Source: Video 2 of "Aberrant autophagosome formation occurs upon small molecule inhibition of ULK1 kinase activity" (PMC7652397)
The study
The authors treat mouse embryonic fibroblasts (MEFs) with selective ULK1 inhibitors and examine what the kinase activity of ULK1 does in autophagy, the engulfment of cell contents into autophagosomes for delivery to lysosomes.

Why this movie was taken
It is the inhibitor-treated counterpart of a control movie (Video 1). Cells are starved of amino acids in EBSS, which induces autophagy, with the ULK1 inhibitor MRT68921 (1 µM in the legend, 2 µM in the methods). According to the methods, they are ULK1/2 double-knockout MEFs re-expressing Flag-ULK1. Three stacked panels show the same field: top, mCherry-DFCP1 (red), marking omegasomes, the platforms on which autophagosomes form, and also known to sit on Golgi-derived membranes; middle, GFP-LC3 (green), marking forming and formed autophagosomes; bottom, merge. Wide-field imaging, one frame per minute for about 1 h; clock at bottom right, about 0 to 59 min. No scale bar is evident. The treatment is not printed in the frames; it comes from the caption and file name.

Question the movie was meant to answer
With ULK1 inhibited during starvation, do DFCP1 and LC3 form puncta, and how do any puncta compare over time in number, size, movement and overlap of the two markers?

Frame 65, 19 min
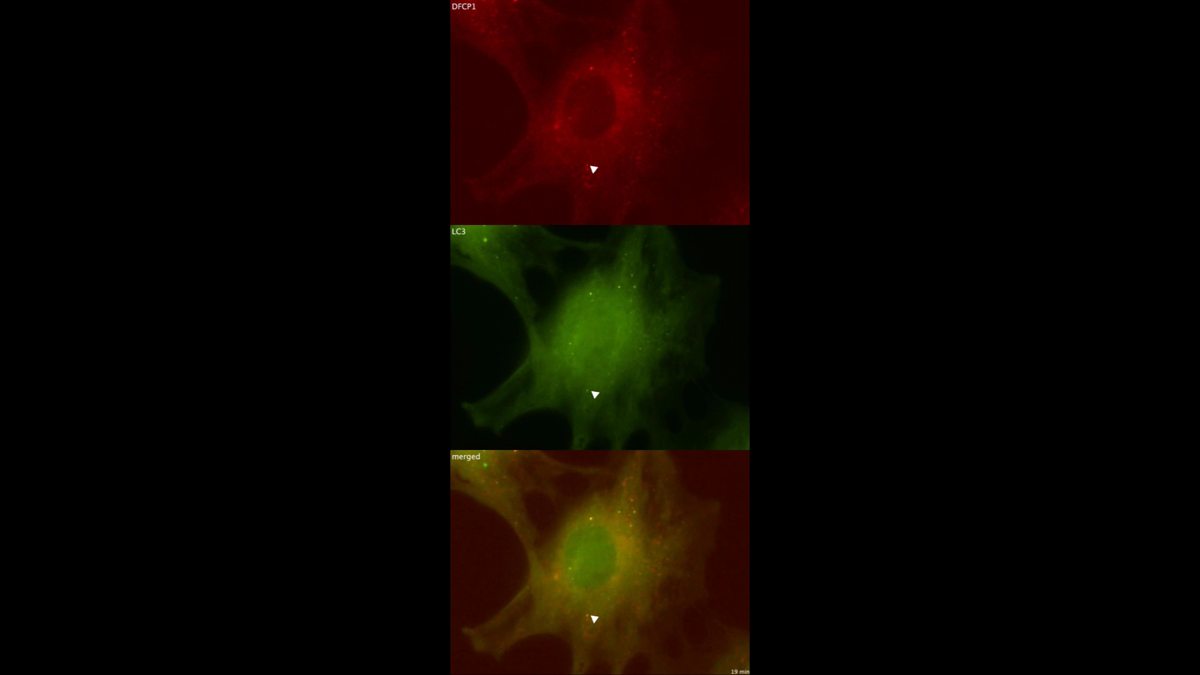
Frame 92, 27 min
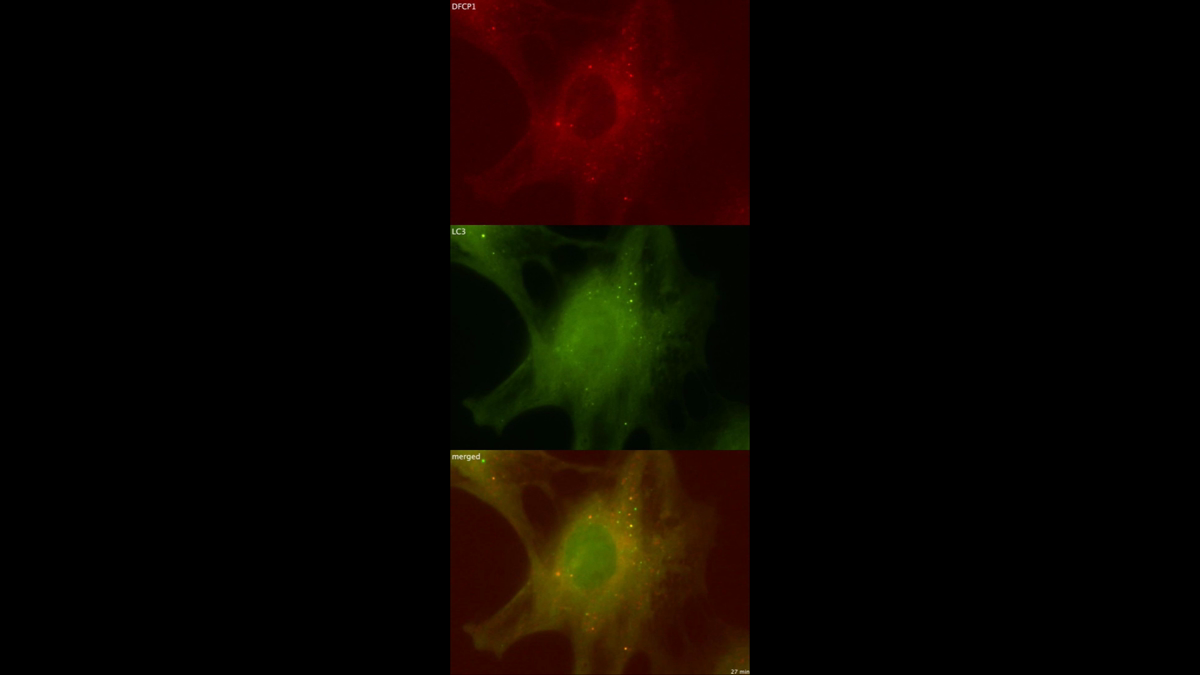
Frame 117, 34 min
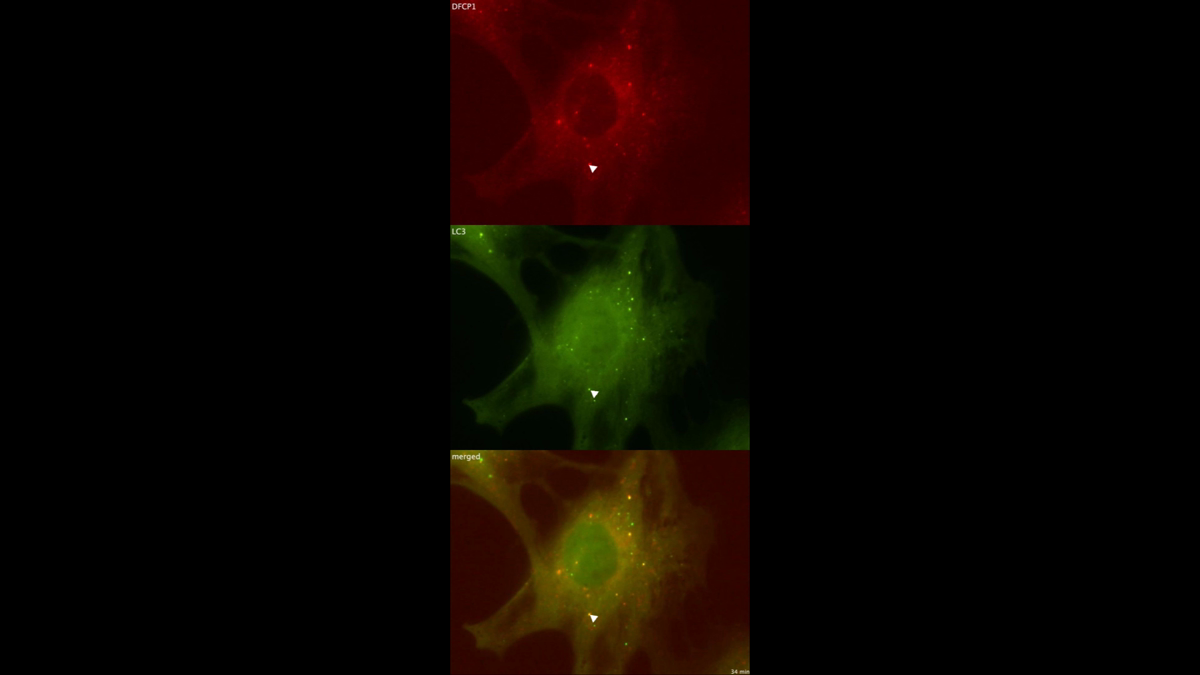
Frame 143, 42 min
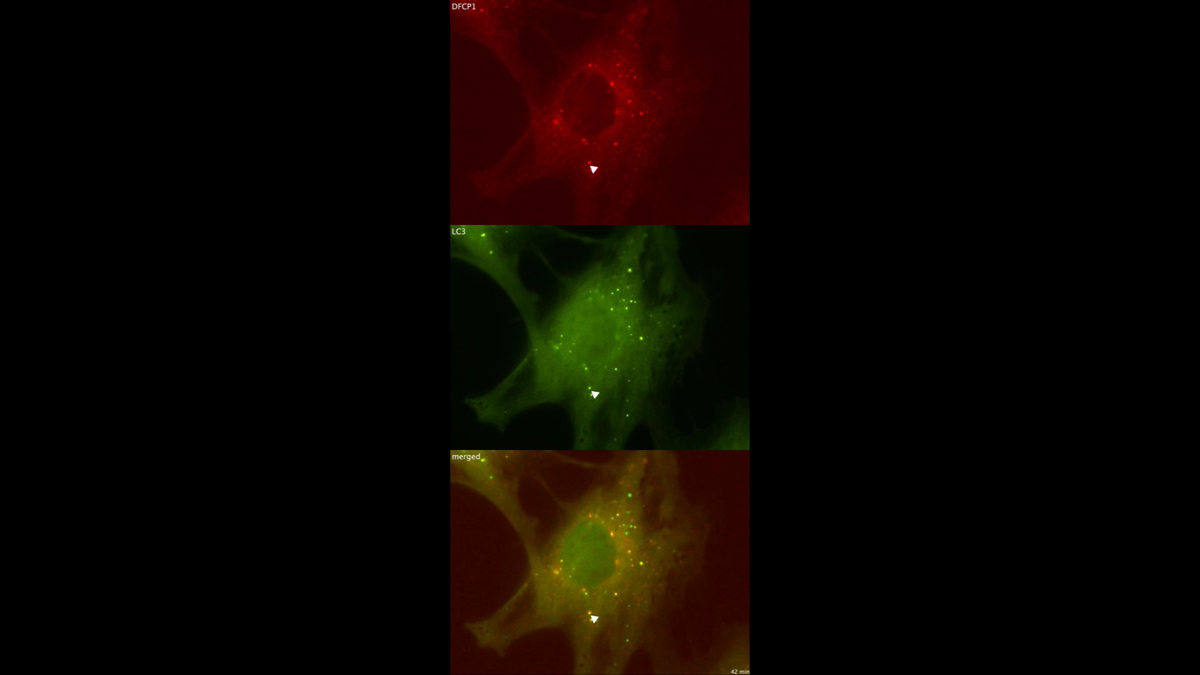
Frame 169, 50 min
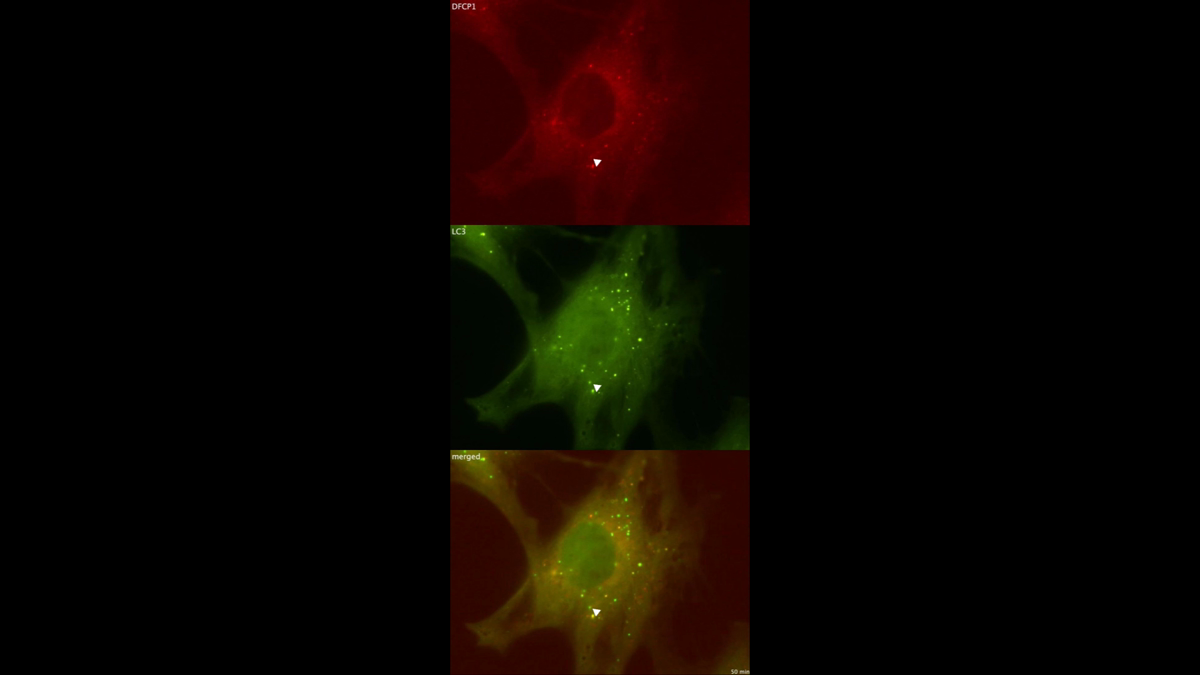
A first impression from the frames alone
LC3 joins DFCP1 within a minute or two at the best-timed site, but DFCP1 stays long: inhibition may slow initiation and release more than LC3 recruitment. Seen: at the row site that begins near 18 min, LC3 follows DFCP1 by a minute or two, and in the neighbouring cell LC3 rises while DFCP1 is still climbing. Several sites hold DFCP1 above half-peak for about 8-11 min, and DFCP1 then leaves while LC3 stays. The earlier comparison gave a median of about 10 min here against 5 min in the control field. Known: ULK1 acts upstream of VPS34/PI3P. Inference: ULK1 activity may limit how often sites start and how quickly PI3P or DFCP1 is cleared, while the DFCP1-to-LC3 step is nearly normal. One site with a roughly three-minute dwell, and the slow marked site, show that the effect is heterogeneous.

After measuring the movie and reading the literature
ULK1-inhibited autophagosome sites run slowly but release
In essentially one cell treated with a ULK1 inhibitor, sites where autophagosomes form gained DFCP1 and LC3 more slowly than in the control movie, yet 24 of 27 early sites were seen to lose at least half of their DFCP1 by the end of the film, so they look slowed rather than permanently stuck.

What cannot be tested comes first: there is one treated field, 20 of 22 strict events are from one cell, and there is no resistant-ULK1, PI3P-probe or temperature control. The cause is inference.

Autophagosomes form on DFCP1-marked omegasomes; LC3 joins, DFCP1 leaves and LC3 stays. The sites the first reader named are real. At the row site DFCP1 half-rises at 19.3 min, LC3 at 21.2, and DFCP1 half-falls at 29.2 while LC3 stays. In the neighbouring cell LC3 half-rises at 26.4 while DFCP1 is still climbing.

One tracker was run on both movies. Median DFCP1 dwell was 9.2 min in 22 inhibitor events and 3.5 min in 63 control events; the control agrees with the paper's 3-5 min. Synthetic fast and slow events planted in both movies were recovered at their true timing, and the gap remains at matched brightness.

The reading needs changing. DFCP1 build-up is stretched most (x4.6), its fall less (x1.7), and LC3 itself rises in 5.7 v 1.3 min. Half-rise lag reaches 2 min or more in 12/22 v 2/63 events. But first arrival of LC3 is hardly delayed: 0.69 v 0.45 min at a fixed threshold. So LC3 may arrive nearly on time and build slowly; the first reader is right about arrival at best, not about build-up.

DFCP1 does leave. Of events starting before min 40, 24 of 27 fell below half-peak and 3 were unresolved; 2 lasted 15 min or more. Clearance is less complete than in control: 16/22 v 58/63 dropped below a quarter of peak within 8 min. LC3 was retained in all 20 testable tracks. The paper, from four events, says treated sites keep both markers for over 20 min "instead of dissociating". Its plotted trace ends at 40 min; in the movie that marked site loses DFCP1 at 43-45 min, keeps LC3, and a neighbour lights up.

Best reading: in this cell the sequence starts less often and runs slowly, without a general block of DFCP1 exit. A push of ULK1 on VPS34/PI3P is the likely but untested reason. DFCP1 loss does not prove closure, and flux is impaired in the paper. All puncta also move less in this field, so general slowing is a serious rival, as are off-target kinases. DFCP1 ATPase mutants slow only constriction, a different pattern. Test: full-length traces in many fields, with resistant ULK1 and a PI3P probe.

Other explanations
1. LC3 step normal, only release slowed (first reader). For: 7/22 lags are 1 min or less, and fixed-threshold onset is similar. Against: LC3 rise 5.7 v 1.3 min and DFCP1 rise stretched most. About 0.15.

2. Sites stall and fail to dissociate (authors). For: only 16/22 fall below 25% within 8 min, 3/27 unresolved, 2 of the 24 released dwell 15 min or more; low-level dwell in the looser isolated set reaches a median of 13.2 and a 90th percentile of 20 min. Against: 24/27 fall below half-peak, and the authors' marked site loses DFCP1 at 43-45 min. As the general rule here, about 0.1. A later block, after DFCP1 loss, is not excluded.

3. Tracking or crowding bias. For: 44/317 unfiltered control events are unresolved, and few fast spike-ins were recovered in the control (26/100). Against: those recovered have correct timing in both movies; slow ones were recovered more often (39/100), so filtering does not hide slow control events. About 0.05.

4. General slowing of the treated field. For: all puncta move less (net 2.2 v 4.0 px per 4 min); scale is unknown. Against: the stretch is uneven (x4.6 v x1.7). About 0.25; not resolvable with one field.

5. Off-target kinases. Drug-resistant M92T rescues delayed LC3 structures (PMC4416842), but these kinetics were not tested. About 0.15.

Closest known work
Nearest: PMC7652397 (opened; source). Same: longer DFCP1-LC3 overlap, delayed LC3 with MRT68921. Differs: read as failed dissociation from n=4; no lag, rise, fall or release measured.

PMC4416842 (opened): GFP-LC3 movies with MRT68921 show delayed, brighter LC3 structures, not seen in M92T cells; fixed cells show ULK1 and ATG5 on them; called stalled. No DFCP1, no per-site timing.

PMC10329651 (opened): DFCP1 ATPase mutants lengthen omegasome lifetime (330 to 450-500 s) by slowing constriction only. Same: slowed sites. Differs: other perturbation; here build-up is stretched most.

PMC8143212 (opened): wortmannin lowers ATG13 punctum intensity and lifetime; other marker, opposite direction.

Karanasios 2013 seen only as a citation, not opened.

Left as new: that sites under ULK1 inhibition mostly lose DFCP1 within the hour, and that the build-up is the most stretched phase.

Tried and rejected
Loose event selection gave lag medians of 1.3-2.7 min and negative lags from tracks crossing other puncta. Fixed-threshold onset in the looser set showed no lag difference (0.5 v 0.5 min) and little in the strict set (0.69 v 0.45), so the claim is limited to build-up. Following the marked site backward locked onto the white arrowhead before min 35; a picture strip was used. Two inhibitor strict events starting after min 45 had a short median dwell of 4.1 min, expected from truncation but against a uniform effect. Searches found no other live DFCP1 kinetics under ULK1 inhibition.

